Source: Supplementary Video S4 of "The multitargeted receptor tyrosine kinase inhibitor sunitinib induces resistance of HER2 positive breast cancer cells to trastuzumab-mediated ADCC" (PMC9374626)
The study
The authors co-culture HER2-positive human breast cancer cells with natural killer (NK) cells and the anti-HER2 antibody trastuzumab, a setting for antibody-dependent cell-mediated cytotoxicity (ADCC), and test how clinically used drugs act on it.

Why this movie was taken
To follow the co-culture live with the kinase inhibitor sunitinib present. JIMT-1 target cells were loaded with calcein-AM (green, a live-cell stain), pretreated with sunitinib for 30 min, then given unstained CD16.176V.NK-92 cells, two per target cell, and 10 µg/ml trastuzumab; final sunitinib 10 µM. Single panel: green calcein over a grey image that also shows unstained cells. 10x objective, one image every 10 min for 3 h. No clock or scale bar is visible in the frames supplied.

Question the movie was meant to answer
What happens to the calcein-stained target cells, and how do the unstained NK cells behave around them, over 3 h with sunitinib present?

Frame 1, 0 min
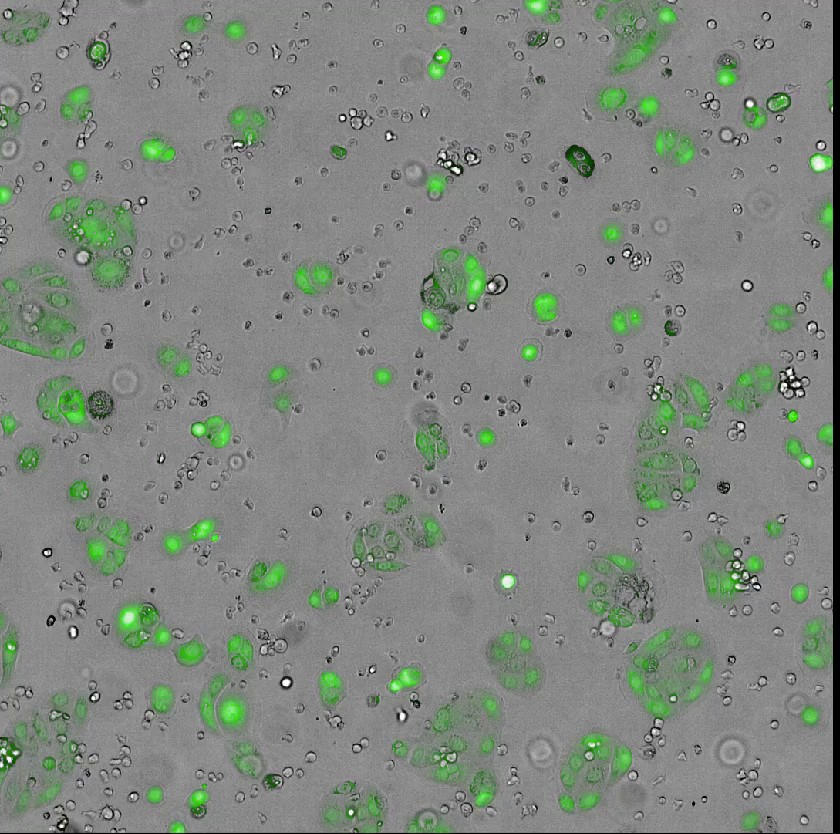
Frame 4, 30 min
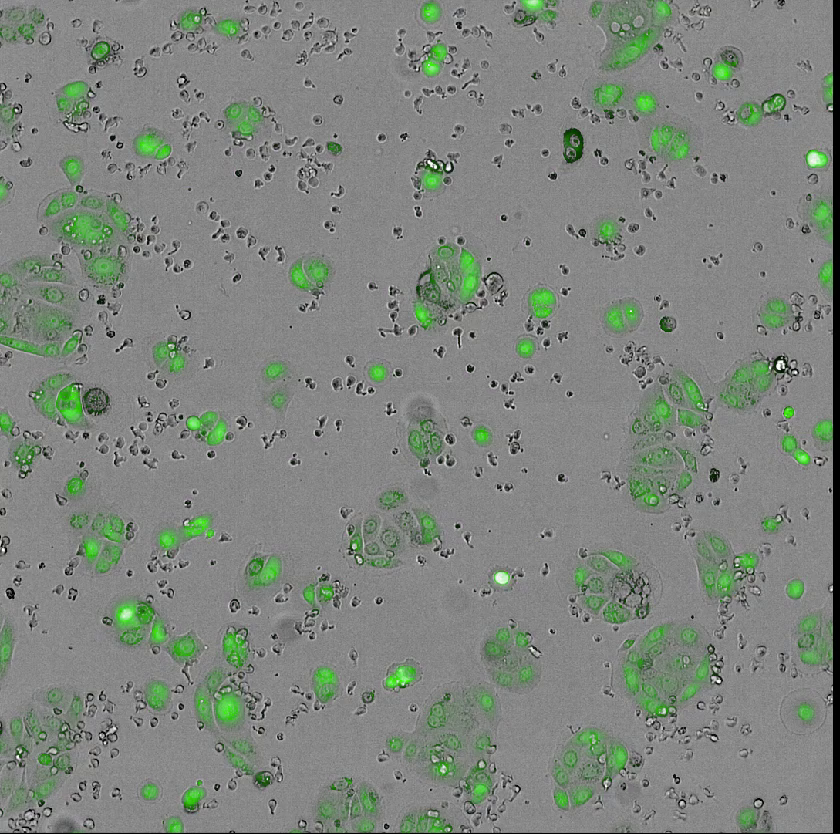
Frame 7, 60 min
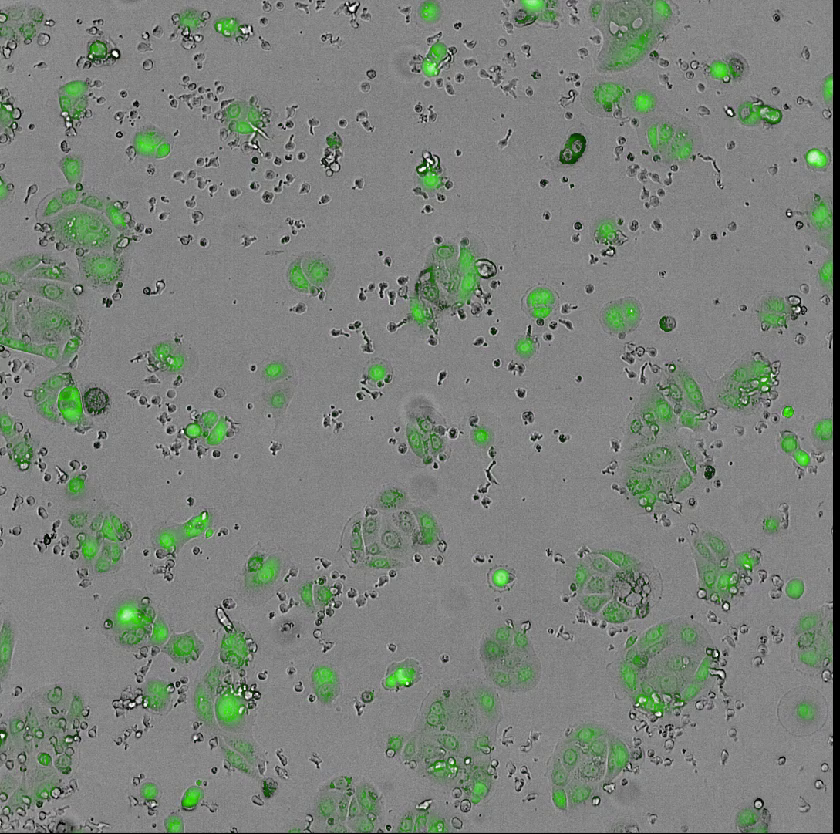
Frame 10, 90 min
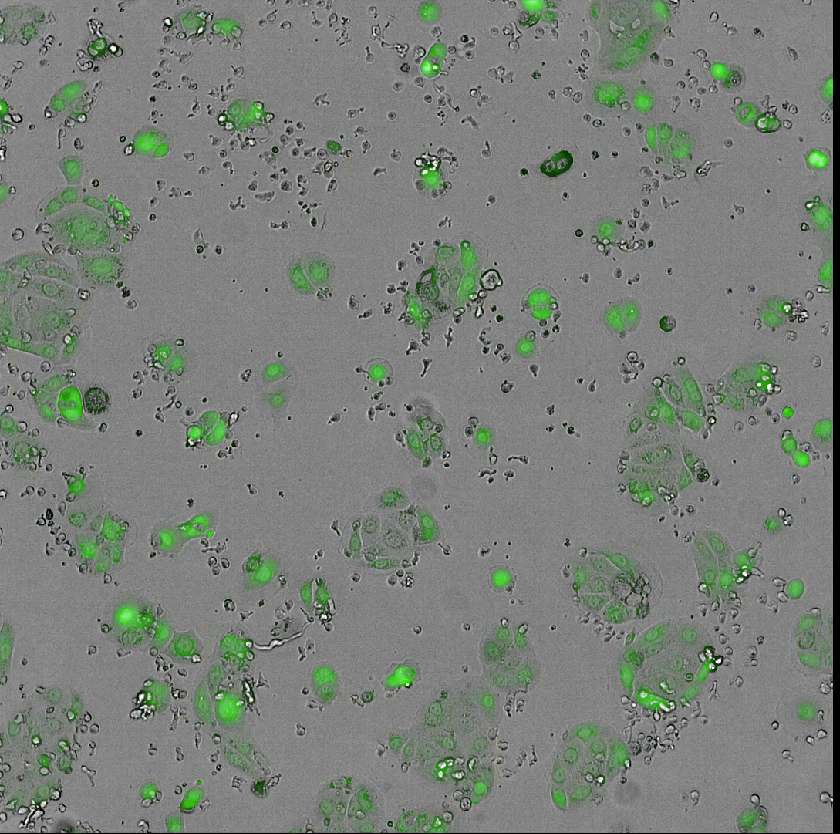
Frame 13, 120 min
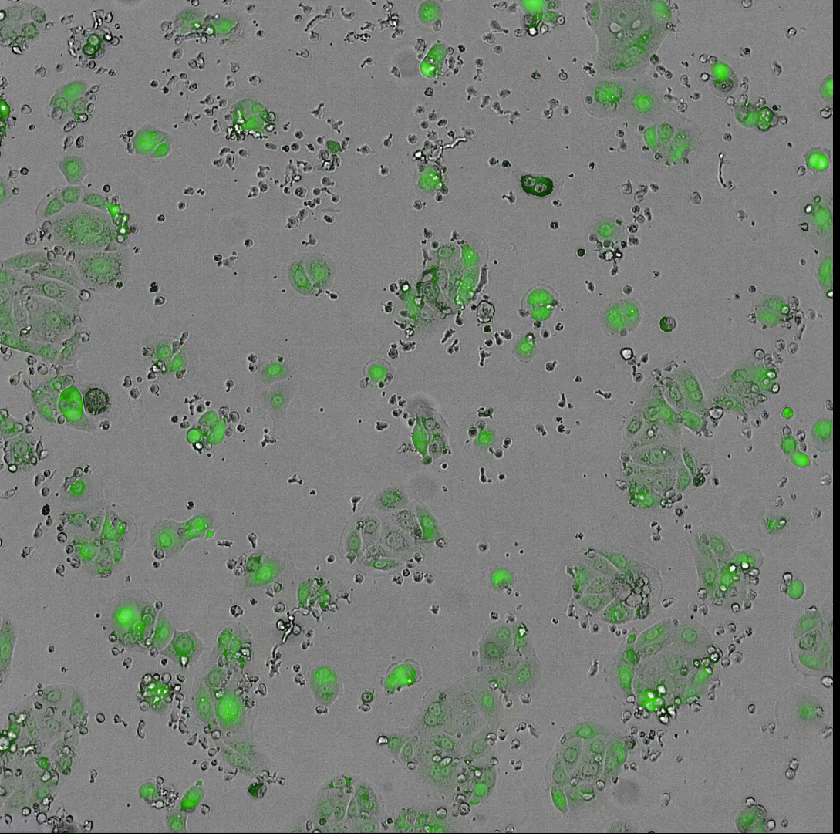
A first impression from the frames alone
A large, round, calcein-negative cell stays beside an island for about 100 min, then moves over and away from it while changing shape. Seen: a rounded cell with no obvious dye, clearly wider than most NK cells, sits against the bright crescent of the central island from 0 to about 100 min. It overlaps the island edge at 110 min and lies just below the island at 120 min. It is elongated or tailed at 130-140 min. By 180 min it is several of its own diameters away, round again, with NK cells near it. The notes do not mention it. Inference: the shape change and continued travel suggest a living, motile cell, not a ghost or bubble. It could be a giant NK-92 cell, a JIMT-1 cell that never loaded or exported its dye, or a loosely attached dead cell carried by NK cells. If it is a tumour cell, absence of calcein is not a safe sign of death in this assay; if it is a giant NK cell, the effector population is heterogeneous. I assume it is the same object across the 110-120 min jump.

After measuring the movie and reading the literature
A large unstained cell leaves a tumour island
In one movie, one unusually large cell with almost no live-cell dye sits beside a tumour island for nearly two hours, then changes shape and travels about six cell widths away, but the movie cannot show whether it is an oversized killer cell, an unstained tumour cell or a dying cell being dragged.

This rests on 1 cell in 1 of 2 movies. What it is cannot be tested here: there is no lineage label and no death dye, and images are 10 min apart.

In an assay where tumour cells are green and killer cells unstained, a large unstained cell fits neither group by appearance. The first reader's description holds. The cell sits against the bright crescent of the central island from 0 to 110 min, shifting 14 px net. By 120 min it is clear of the edge; it stretches at 130 min, is teardrop-shaped at 140 min and round by 160 min. It ends 119 px from its 110 min position on a nearly straight path. It is 19-20 px wide against a median of 12 px for NK-sized cells, about 30 µm if the movie shows the field of Fig. 1c. Static cells do not move, so drift is not the cause. A ring search finds it among the top five candidates in 4 of 4 frames, and no second travelling cell like it was seen in either movie's top candidates.

Its green excess is 0.8-3.4, against 73-110 in a stained cell. But it is not simply at NK level: in 6 of 7 frames only about 4-10% of NK-sized cells are as green. Two dye-poor cells read 12-17, but a third falls to 3-5, so dye does not settle lineage.

The reader's inference of a living, motile cell is plausible but unproven. For it: shape changes, straight travel, and steps near the 90th percentile of NK-sized cells. Against it: a swollen look, a round shape during fastest travel, stretching toward small cells at 130-140 min, and a dark pair that stays near, although the cell overtakes that pair. NK cells are known to drag targets occasionally (PMC3945532). I put an oversized NK-92 cell at 40%, a dragged dye-lost tumour cell at 33%, a live dye-negative tumour cell at 18% and a mistaken track or contaminant at 9%. The leading reading is only narrowly ahead. Continuity across 110-120 min is inferred.

Nothing checked in the paper mentions such a cell; all eight main figures and Fig. S2 were viewed. That calcein is an imperfect sign of life is known (PMC4619620). One unidentified cell does not change the paper's conclusion. A CD56 or HER2 label, a death dye and one-minute imaging would settle it.

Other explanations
1) A rounded, dye-lost dead or dying JIMT-1 cell dragged by attached NK cells: about 33%. For: swollen look; elongation in frame 14 with dark small cells at one pole; neck to an NK-sized knob in frame 15; dark pair stays near throughout frames 13-19; slightly more green than most NK-sized cells; NK cells occasionally drag targets (PMC3945532). Against: pair is overtaken, no clear leader, near-straight travel; the two static dye-poor round cells in S4 did not move.
2) A live JIMT-1 cell that never loaded or exported dye: about 18%. For: starts against an island; slight green excess; dye-poor nucleated cells exist, e.g. near (727,58), which circles a stained neighbour. Against: that cell and the granular cell read 12-17. This control is weak: the dark-green round cell read 12.1 in frame 2 but 2.8-4.8 later at an off-centre point, overlapping the object.
3) Two objects joined at frames 12-13, or a contaminating cell: about 9%. Nothing visible supports it; the 10 min interval cannot exclude it.
4) Bubble, stage drift or bulk flow: not supported. Patch correlation in a check had scattered large values, read as moving cells.

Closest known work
NEAREST: PMC3945532 (passages opened). Primary human NK cells with 293T targets; IL-2-activated cells are about twice as big as resting ones and occasionally dragged target cells (data not shown). Same: enlarged motile NK cells and moving target-NK assemblies. Differs: primary NK, no trastuzumab or sunitinib. Left as new: one dye-poor, about 30 µm travelling cell of unknown type in this assay, an anecdote.
PMC4619620 (passages opened): calcein loads unevenly, leaks, is lost in necrosis-like killing and can stay in apoptotic bodies; so calcein as an imperfect sign of life is known. No motile dye-negative cell in the passages read.
PMC3622673 (opened, search terms gave no match; abstract): ABCB1 and calcein-AM efflux; supports dye export only in principle.

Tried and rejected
Stage drift and bulk flow. Size segmentation in a check did not isolate the object, so its size is eye-fitted. The 'single green' point in a check was misplaced; corrected in a check. S3 template tracks mix cell motion, frame shift and slippage. The dark-pair test weakens but does not exclude dragging. My first reading that its green was at NK level was rejected by the ranking in a check, and the giant-NK probability lowered from 45% to 40%. Ring candidates beyond the top 14 per frame were not viewed.

